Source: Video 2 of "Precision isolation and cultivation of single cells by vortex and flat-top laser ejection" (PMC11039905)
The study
The authors use laser-induced forward transfer to eject chosen single microbial cells from a chip onto a receiver. Cells sit on a chip coated with a 25 nm aluminium film that absorbs a 2 ns, 532 nm laser pulse. A spatial light modulator shapes the beam, and Gaussian, flat-top (even intensity) and vortex (ring-shaped) beams are compared.

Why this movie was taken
It is one of three high-speed side-view recordings, one per beam; this one should be the flat-top beam. That match rests on the file number, as the frames carry no labels. The text gives the cells as E. coli. The chip is mounted upside down above a receiver; for these recordings the gap is given as 170 µm. It is a single panel with black borders. No fluorescent marker is described for this view, and the blue colour is not explained. The camera runs at up to 1,088 frames per second; playback speed is not stated, and there is no clock or scale bar.

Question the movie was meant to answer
Does a cell leave the chip after the pulse, and if so, what path does it take and where does it end up?

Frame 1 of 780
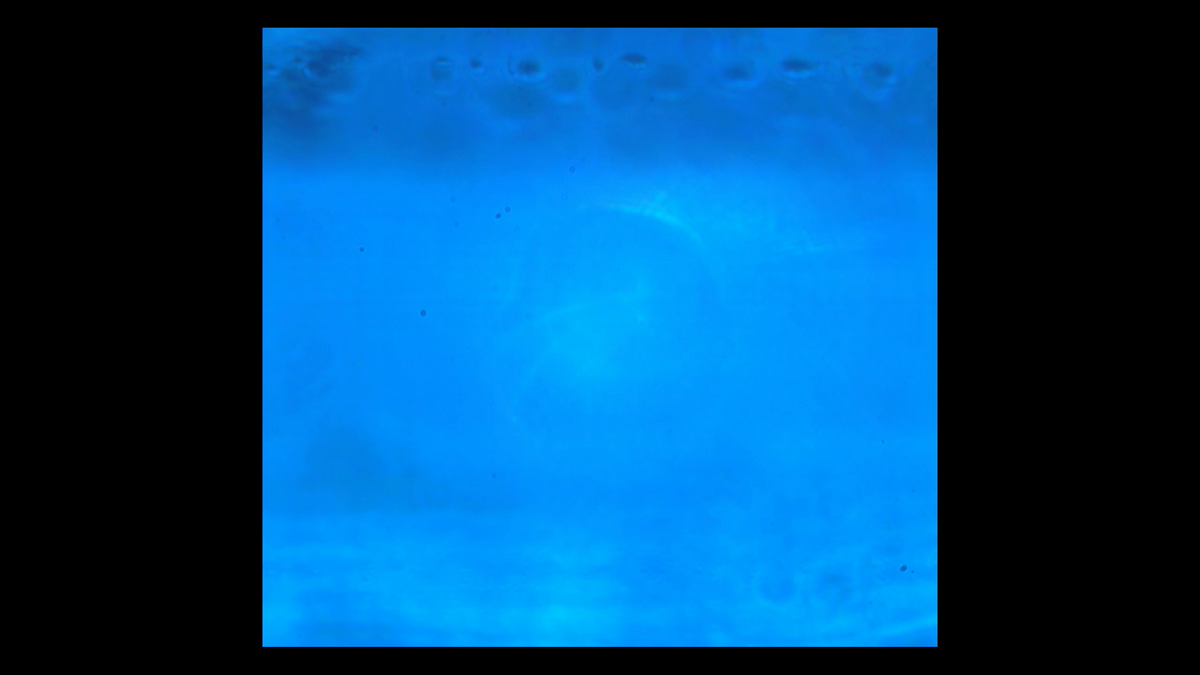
The system is a layer of E. coli, rods about 1 µm wide and 2 µm long, held by surface adhesion to an inverted chip above a receiver. The bacteria play no active part in leaving: a 2 ns pulse is too short for any physiological response. The 25 nm aluminium film beneath them absorbs the light, and in related laser-transfer work rapid heating and vaporisation of such a film supplies the push. The metal also takes up much of the light that would otherwise reach the cell, though heat, pressure and acceleration could still injure its envelope. A flat-top beam should spread the push evenly under the cell, probably favouring a straight departure. The experiment tests whether adhesion is broken and whether the cell then crosses the 170 µm gap.

At present the system looks at rest. The dark band at the top is probably the chip, and the bodies along it seem too large for single E. coli if the clear zone below is the full gap; they may be clumps or dried residue. The gap holds no plume or obvious ejected cell. Its few small dark specks cannot be called bacteria unless they move, since fixed dirt in the optics would look similar. Viability cannot be judged without a marker.

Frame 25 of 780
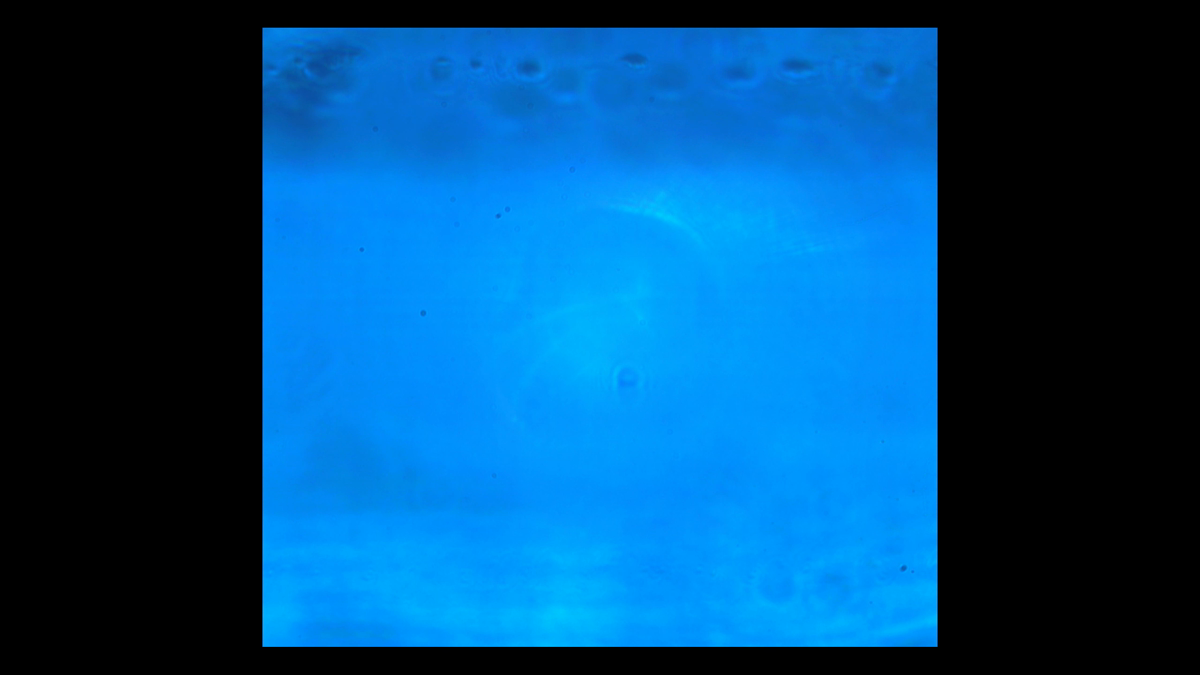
The pulse has broken one body's adhesion and thrown it into the gap: a small body on the chip, still attached at frame 19, is gone by frame 21, when a blurred body appears below the vacant spot. The two are probably the same. Taking 170 µm as the distance from the row of chip bodies to the receiver, it crossed about 108 µm while drifting only 9 µm sideways, a path about 5° from straight down. A fainter lobe just beneath it may be a companion fragment or an effect of defocus.

The flight itself was missed, and the body then barely moves to frame 25. Drag probably consumed its momentum: in air, a micrometre-scale particle loses launch speed in well under a millisecond, then only settles or drifts. It has not landed.

The pulse also marked the chip beyond its target. Sites about 30 µm to one side and 80 µm to the other, with a weaker one between, change outline in the same step and stay changed, though the large neighbours remain. Pressure may have shifted bodies or residue there, or stray laser light may have touched the film. Whether the ejected body is one E. coli, a clump or a cell with liquid is unclear, because defocus enlarges it. The gap specks stayed put, so they are probably dirt.

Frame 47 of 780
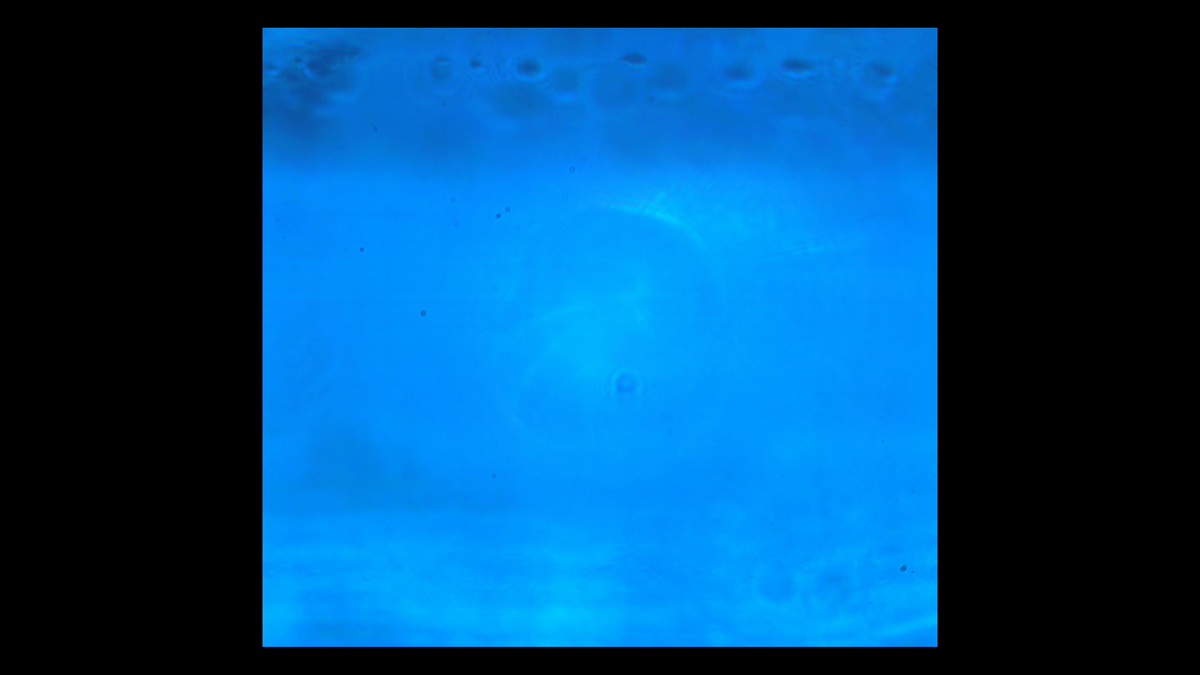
The ejected body is now settling gently rather than flying. From frame 25 to frame 47 it sinks only a fraction of its own blurred width toward the receiver and shifts about half a micrometre sideways, with no rebound or landing. This supports the earlier view that drag spent the launch momentum early, leaving gravity and perhaps weak currents to move it.

The slowness also hints at its size. If each frame is a separate exposure at no more than 1,088 per second, it sank about 2 µm in at least 20 ms, or roughly 95 µm/s at most. A single E. coli should settle in air at tens of µm/s, whereas a clump or droplet as wide as the blur would fall at millimetres per second. A bacterium-sized body, enlarged by defocus, is therefore plausible, though an updraught or a liquid-filled gap could also slow a larger one.

The neighbours remain attached, so the chip shows no delayed detachment.

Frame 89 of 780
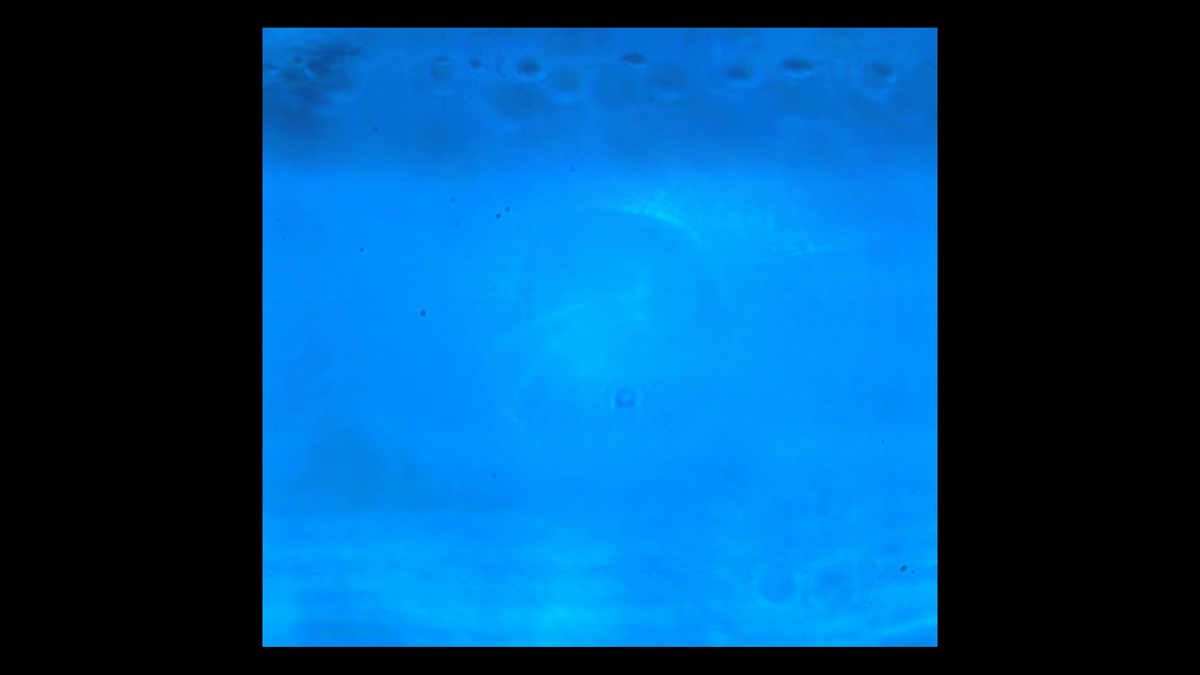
The ejected body is still settling, and faster than before. Between frames 47 and 89 it sinks by a bit more than half its blurred width, almost straight down. Leftover launch speed would have gone long ago, so the fall is mainly gravity balanced by drag. A particle this small reaches that balance within a fraction of a millisecond, so a speed that rises over tens of milliseconds needs something more, such as a weak downward current or reduced drag beside a companion.

On the same scale and frame-rate assumptions, it sank just under 5 µm in at least 39 ms, at most about 120 µm/s. In air, that upper limit would suit a particle just under 2 µm across, slightly large for one compact E. coli. A cell carrying liquid or film debris, or a pair of cells, is therefore possible; a slower true frame rate would again allow a single cell.

The faint lobe beneath it is already weaker. The body remains in the gap, and no neighbours have detached.

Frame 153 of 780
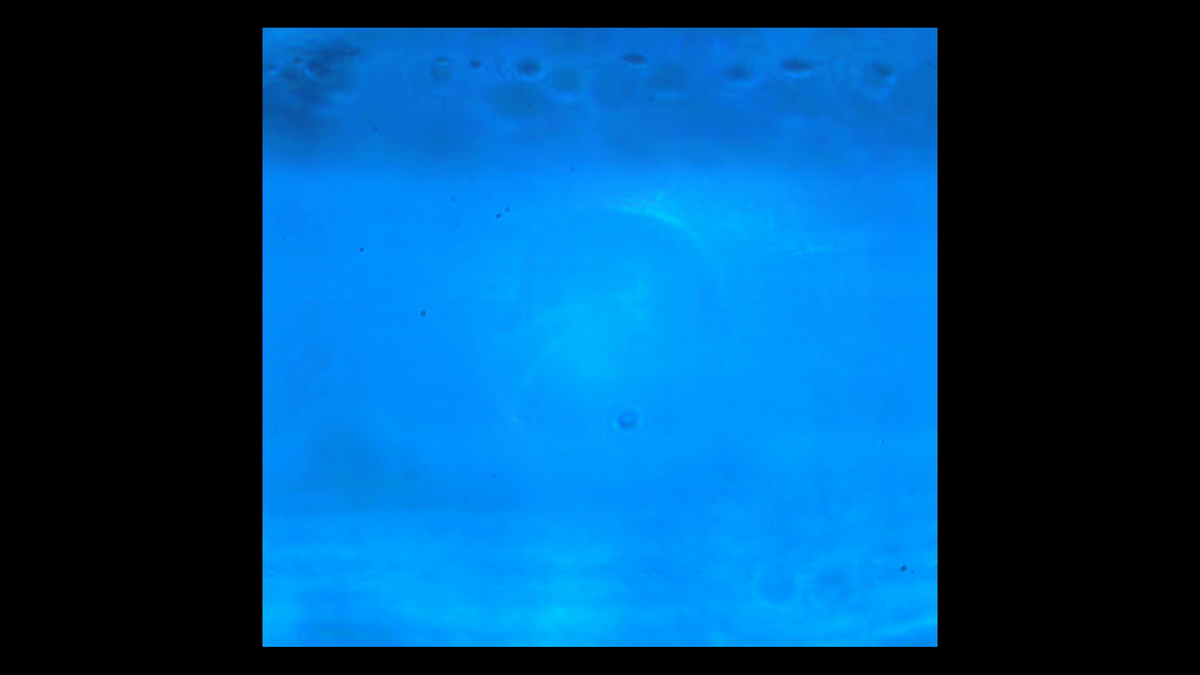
The ejected body is still settling toward the receiver, but its pace changes partway. Between frames 89 and 153 it sinks about 7.6 µm in at least 59 ms, nearly straight down. It falls fastest, up to about 145 µm/s, until about frame 130, then slows rather abruptly to about 95 µm/s. Gravity balanced by drag remains the base of the motion, but a steady weight cannot produce such a change. A fading downward current is one explanation. Another is the faint lobe beneath the body, which keeps weakening: if it is a companion, the two would fall faster close together and slow on parting. Defocus could also produce that lobe, so this is a guess.

Its core now looks darker and more compact, so it may have drifted along the viewing axis or turned.

Persistence also bears on identity: in unsaturated air, a pure water droplet of a few micrometres would usually evaporate within tens of milliseconds. A solid core, such as a cell or film debris, is therefore likely. A cell would risk drying during so slow a descent, but its viability is not visible. The neighbours stay attached.

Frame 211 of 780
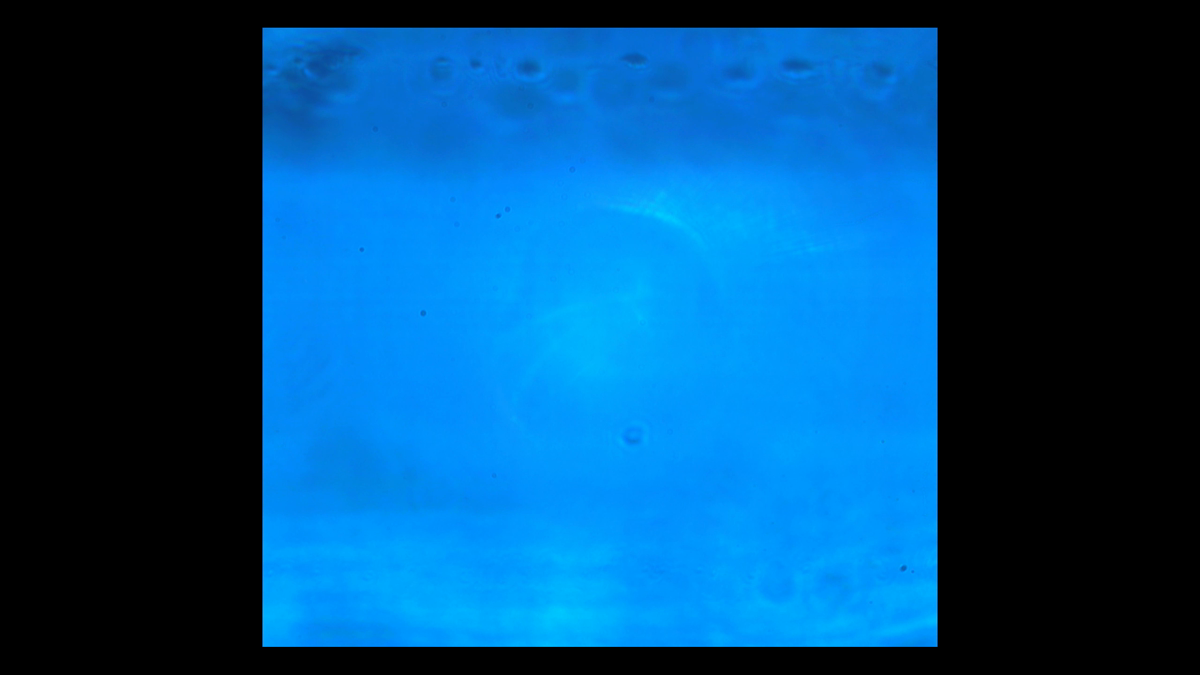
The ejected body keeps the slower pace and now drifts clearly sideways. Between frames 153 and 211 it sinks about three-quarters of its blurred width and moves sideways by roughly a third of that distance. On the same assumptions it sank just over 5 µm in at least 53 ms, at most about 100 µm/s.

Gravity cannot explain the sideways part. A rod falling obliquely can glide, but one as short as E. coli should deviate only slightly, so a weak air current is more likely, with random thermal motion adding to it. The slower fall could reflect the same current, the loss of a companion, or water loss making the body lighter; the frames do not separate these. It is too far from the receiver for that surface to slow it.

The faint lobe beneath it has almost gone and its outline again softens into a ring, consistent with a focus shift or turning. It has not landed, and its chip neighbours stay attached.

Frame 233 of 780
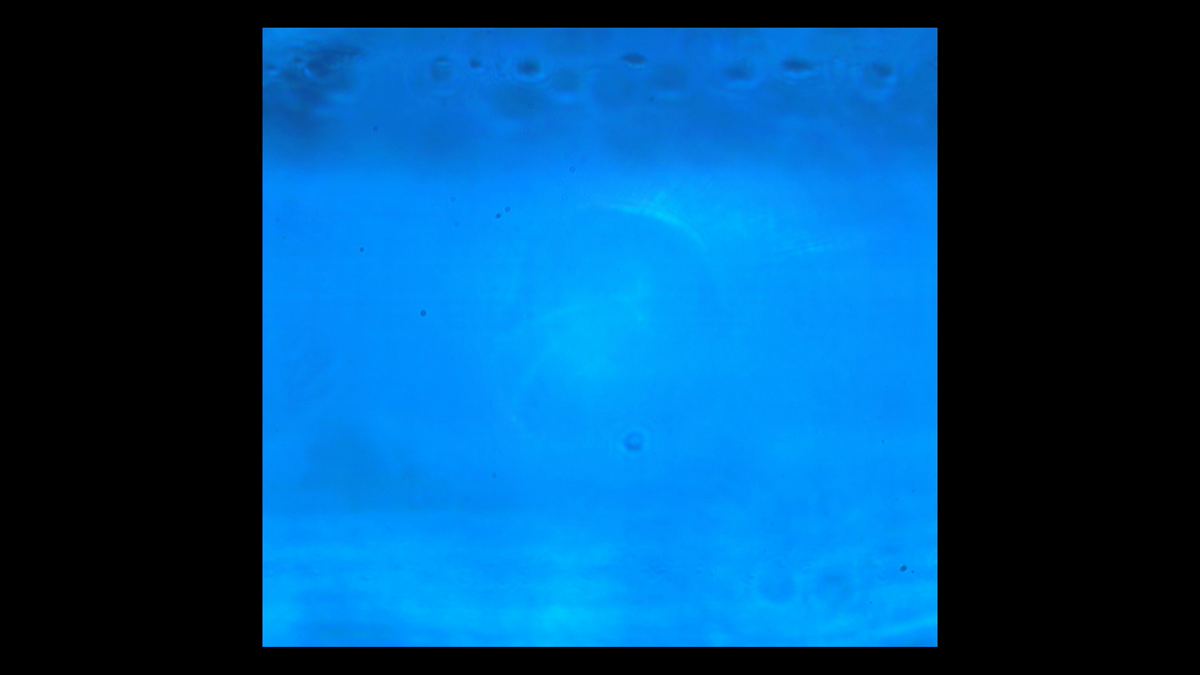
The ejected body is still settling under gravity balanced by drag, at the pace it has held since about frame 130. Between frames 211 and 233 it sinks about a third of its blurred width. On the same assumptions this is roughly 2 µm in at least 20 ms, or up to about 100 µm/s, indistinguishable from the previous interval. A steady speed gives no support to continuing water loss, as expected if any loose liquid had already gone, but a small change in mass would be missed here.

Its sideways shift is now only about 0.3 µm, so the sideways current has probably weakened.

Roughly 40 µm of fall remains on this scale. The body has not landed, and its neighbours remain attached to the chip.

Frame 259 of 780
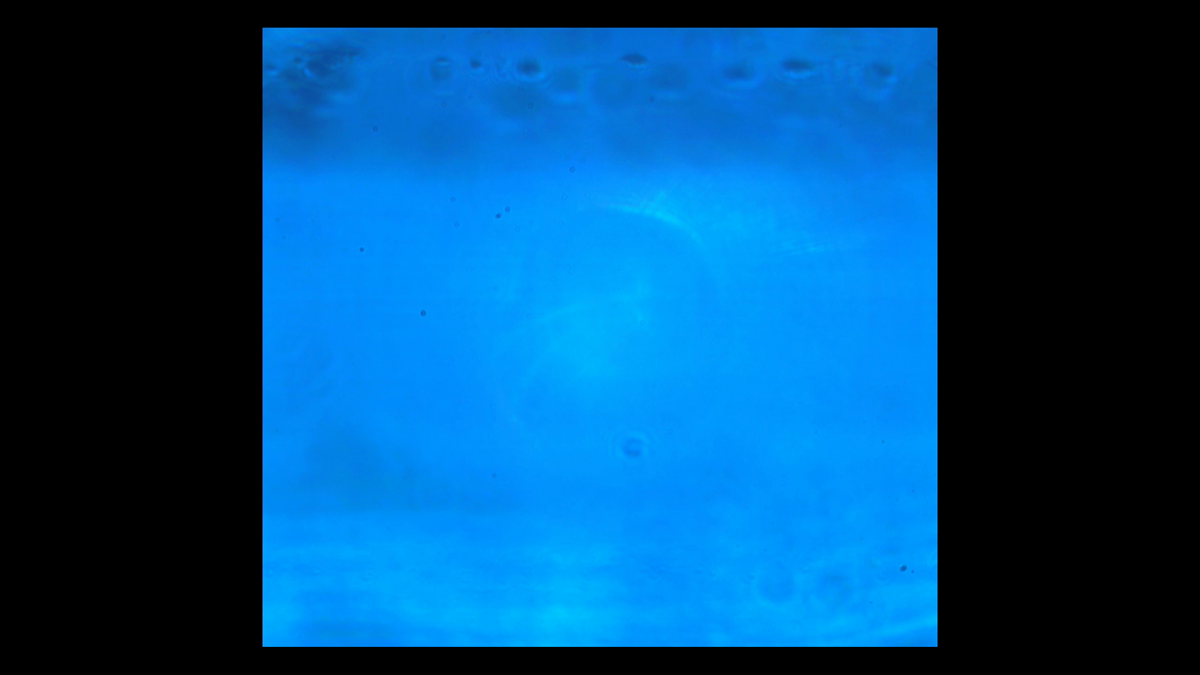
The ejected body is still falling under gravity balanced by drag, and it may be moving along the viewing axis as well. Between frames 233 and 259 it sinks just under 2 µm in at least 24 ms, up to roughly 70–85 µm/s, with almost no sideways shift. That is somewhat slower than the 100 µm/s of the last two intervals, but the difference is only about half a micrometre of travel, so this interval by itself does not prove slowing.

Its outer rings have strengthened around a softer core, which favours a small focus shift, although turning could contribute. One guess is that a weak current which had been helping it down is still dying away. Water loss remains possible. Drag from the receiver itself should be negligible, with about 40 µm still to fall.

The body has not landed, and its neighbours stay attached.

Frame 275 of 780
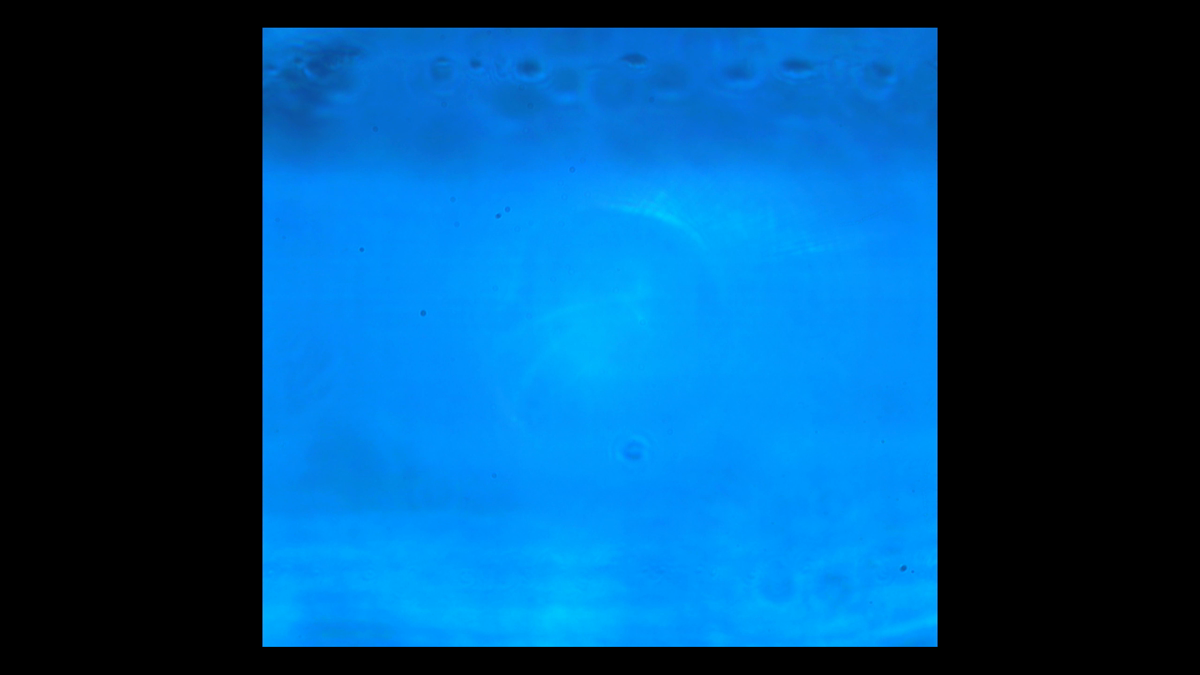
The ejected body keeps settling at the slower pace, which makes real slowing more likely than a random fluctuation. It sinks about 1.1 µm in at least 15 ms, at most about 80 µm/s, with no clear sideways shift. Across frames 233–275 it averages about 80 µm/s and falls about 3 µm, little more than half the distance its peak rate would have given. Its sideways wander over similar times is only a fraction of a micrometre, so random motion should not account for that shortfall.

Its rings are little changed, which weakens my guess of a current carrying it steadily along the viewing axis. Small back-and-forth drift or tumbling fits better; a short rod's drag also changes modestly as it turns. A faded downward current, a lost companion or lost mass could still explain the slower fall.

With about 38 µm apparently left, it has not landed, and its chip neighbours stay attached.

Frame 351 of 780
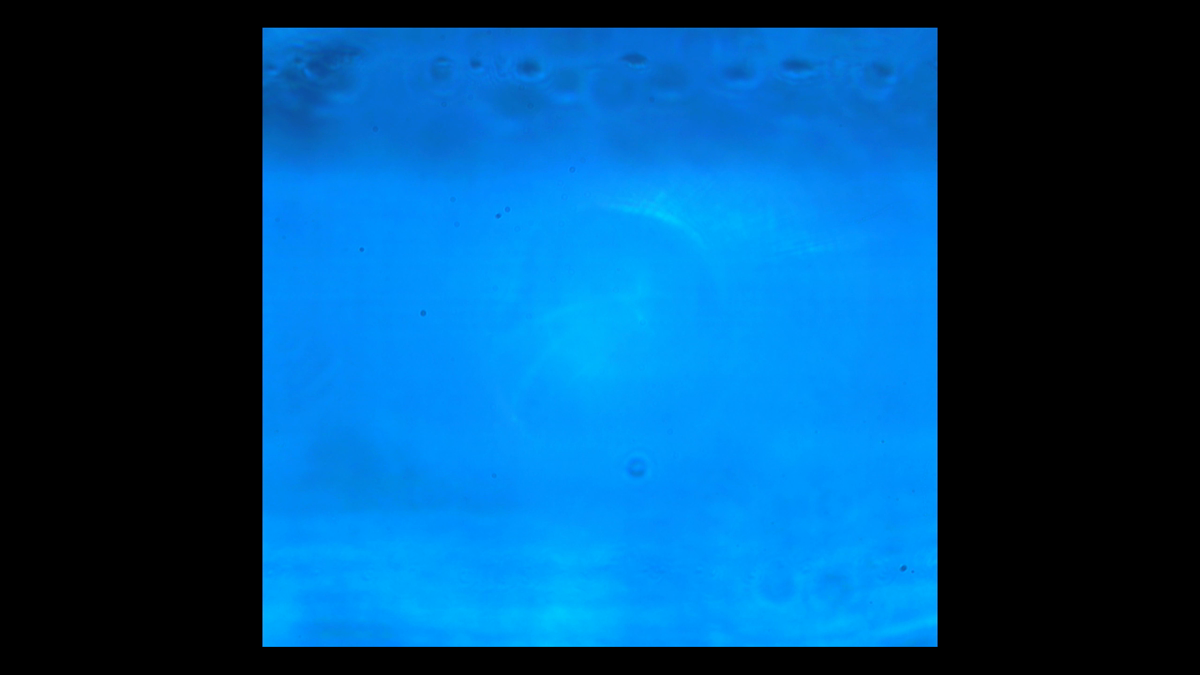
The ejected body is still settling under gravity balanced by drag, at the slower pace. Between frames 275 and 351 it sinks just under 6 µm in at least 70 ms, up to roughly 85 µm/s, matching frames 233–275. Over this longer interval random motion matters less, so the slowing now looks real and levelled off rather than progressive. A downward current that has died away, a companion that has parted, or mass loss that has ended would fit.

At that speed, a water-density sphere would be about 1.6 µm across in air, within reach of a single large E. coli. That size depends on still air and on the assumed frame rate. The attached body spanned about 4 by 5 µm, blur included, so something larger, held up by rising air or filmed faster than assumed, is not excluded.

It shifted sideways by about 1.2 µm. Its outline is now a compact ring with a bright centre, so its depth or orientation has probably changed again. About 32 µm appears to remain, so it has not landed; its chip neighbours stay attached.

